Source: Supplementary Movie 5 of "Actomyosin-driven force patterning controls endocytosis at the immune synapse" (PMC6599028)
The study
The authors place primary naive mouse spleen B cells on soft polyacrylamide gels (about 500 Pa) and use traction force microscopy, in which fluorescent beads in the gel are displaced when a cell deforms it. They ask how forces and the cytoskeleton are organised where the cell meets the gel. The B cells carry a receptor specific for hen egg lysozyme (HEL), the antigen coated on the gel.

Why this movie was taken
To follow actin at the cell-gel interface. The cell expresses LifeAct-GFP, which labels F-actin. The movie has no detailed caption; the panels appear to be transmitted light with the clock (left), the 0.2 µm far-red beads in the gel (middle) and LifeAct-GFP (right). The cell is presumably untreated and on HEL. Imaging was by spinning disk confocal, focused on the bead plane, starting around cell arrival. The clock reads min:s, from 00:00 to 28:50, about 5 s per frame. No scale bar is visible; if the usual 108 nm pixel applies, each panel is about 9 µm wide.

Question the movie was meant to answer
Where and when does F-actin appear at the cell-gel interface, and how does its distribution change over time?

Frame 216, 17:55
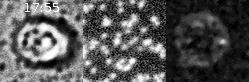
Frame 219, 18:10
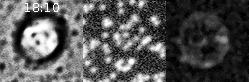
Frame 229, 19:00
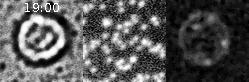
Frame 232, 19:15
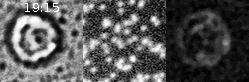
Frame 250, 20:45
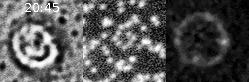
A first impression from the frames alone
Contraction of the upper body and traction at the contact come apart in both directions. Seen: by 19:00 the body has widened back from about 4 to 5 µm while margin beads stay about 0.18-0.2 µm inward. After the next squeeze, the beads recoil to roughly half by 20:05 while the body is still compact. Earlier contractions (08:00, 10:50) rose and fell together. Inference: two actomyosin pools, one in the upper cortex and one at the synapse, could be regulated separately; slipping bonds or slow gel relaxation could also produce one of the two lags, but hardly both.

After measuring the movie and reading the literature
B cell body squeezes without matching gel pull
In one episode in one B cell on a soft antigen gel, the cell body widened again while its base kept pulling the gel inward, and about a minute later the base let go while the body was still squeezed; why this happens was not tested.

The tests that would show two separate contractile systems (side views, whole-cell myosin, local inhibition) cannot be run on these movies, so the cause is untested. What can be checked is whether body shape and pull on the gel come apart. In one episode in one cell, they do.

I outlined the body and tracked eight beads around the contact against five reference beads. The body narrowed to 3.9 um at 18:15, widened to 4.9 um at 19:00 and narrowed again to 4.0 um at 19:50. The beads moved inward from 114 to 191 nm and were still at 193 nm when the body was wide. They fell to 130 nm by 20:00-20:20 while the body was about 4.2 um. The change during widening is zero within error (+7 +- 13 nm); the recoil is outward in 8 of 8 beads (-85 +- 15 nm). A second body measure and a second displacement method agree; the outer edge of the halo does not show the cycle.

The separation is not complete. Traction dipped briefly near 19:25 and rose again with the second squeeze. Across the record, body narrowing correlates best with traction 40-60 s later, so one contraction with a delay remains possible. Earlier, body and traction agreed near 10:50 and partly near 08:00, but not near 10:00-10:20 or 17:05.

Focus drift and slow gel relaxation are unlikely: outer-bead sharpness and reference beads barely change, and the same beads recoil within 20 s. Bond slip could explain only the second half.

The LifeAct footprint shrinks once, from 6.7 to 6.0 um, and recovers with the beads. Traction correlates with it (r -0.70) better than with body width (r -0.27, p 0.16), but an edge-based footprint gives only -0.37, and -0.18 outside the episode. In Movie 3, stress returns to baseline between two peaks while the body stays narrow, which repeats one half of the pattern; there the myosin footprint follows the body more than the stress.

My preferred reading, at about even odds, is a basal contraction lasting about 110 s with looser shape changes above it. The body disc is narrower than the footprint and is a refractive outline, so reshaping during one contraction is a strong rival. The source paper calls these pulses global contractions and does not compare them with body shape in the parts I read or viewed. The nearest related work separates synaptic from non-synaptic actin in perturbed B cells without traction.

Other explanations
1) One cell-wide contraction, with a delay to the base or with reshaping or blebbing of the upper body changing its projected width (about 40%). For: squeezes push out tails and lobes; the bright disc (3.9-4.9 um) is narrower than the actin footprint (5.6-6.7 um), so it is a refractive outline; the second traction sub-peak at frame 237; the lag curve. Against: a 1 um narrow-wide-narrow cycle with little traction change.
2) Focus change or drift (about 5%). Against: outer-bead sharpness is steady (22.8, 22.7, 22.4, 22.5) and reference beads stay within 13 nm.
3) Gel viscoelastic lag (about 2%). Against: the bead mean falls from 239 to 123 nm in 4 frames (20 s), frames 237-241, so the gel cannot hold beads for the 40 s and more after 18:15. The paper says its gel relaxes on detachment.
4) Bond slip for the second half only (up to 15% for that half, overlapping the readings above). It fits release with a compact body; recovery of the footprint at the same time fits basal relaxation or rim slip. It cannot explain the first half.
5) Tracking error (about 3%). Against: 8 of 8 beads agree in the recoil; sector correlation r 0.92. One sector does not follow (-5 nm in the last window).

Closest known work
Nearest, opened: PMC6599028 (source), pulsatile myosin-II traction with synaptic myosin leading energy, treated as global contraction; body shape is not compared. What is left as new: one measured episode in which body outline and traction disagree in both directions.
PMC9592083 (opened, passages): same group, B cells on antigen droplets; without microtubules, or with active RhoA, actin appears all around the cortex with cell deformation and blebbing while synaptic actin is only mildly altered. Same: synaptic and non-synaptic actin can be separated. Differs: perturbed cells, no traction.
PMC2581916 (opened, passages): spreading fibroblasts show blebbing, protrusion and periodic contraction with different traction. Differs: successive phases, cell edge rather than upper body.
PMC9989885 (opened, passages): optogenetic RhoA activation about 20 s, relaxation about 50 s, in fibroblasts; timescales only.
PMC9142150, PMC10715734, PMC8666840: search openings only.
No paper found in 8 searches measures the lag between body width and traction at a B cell synapse; the search covers titles and abstracts only.

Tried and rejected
Large-window centroid tracking jumped between crowded central beads, so only margin beads were used. Body segmentation fails after about frame 257 as the cell flattens, so late pulses are untested. Halo outer diameter was tried and does not show the cycle. The idea that footprint size generally sets traction was dropped: edge-based r is -0.18 outside the episode and Movie 3 does not support it. Full independence of body and traction was dropped because of the sub-peak at frame 237 and the unexplained lag of 40-60 s. Repeated caption frames in Movie 3 were removed (50 to 40) before correlating.

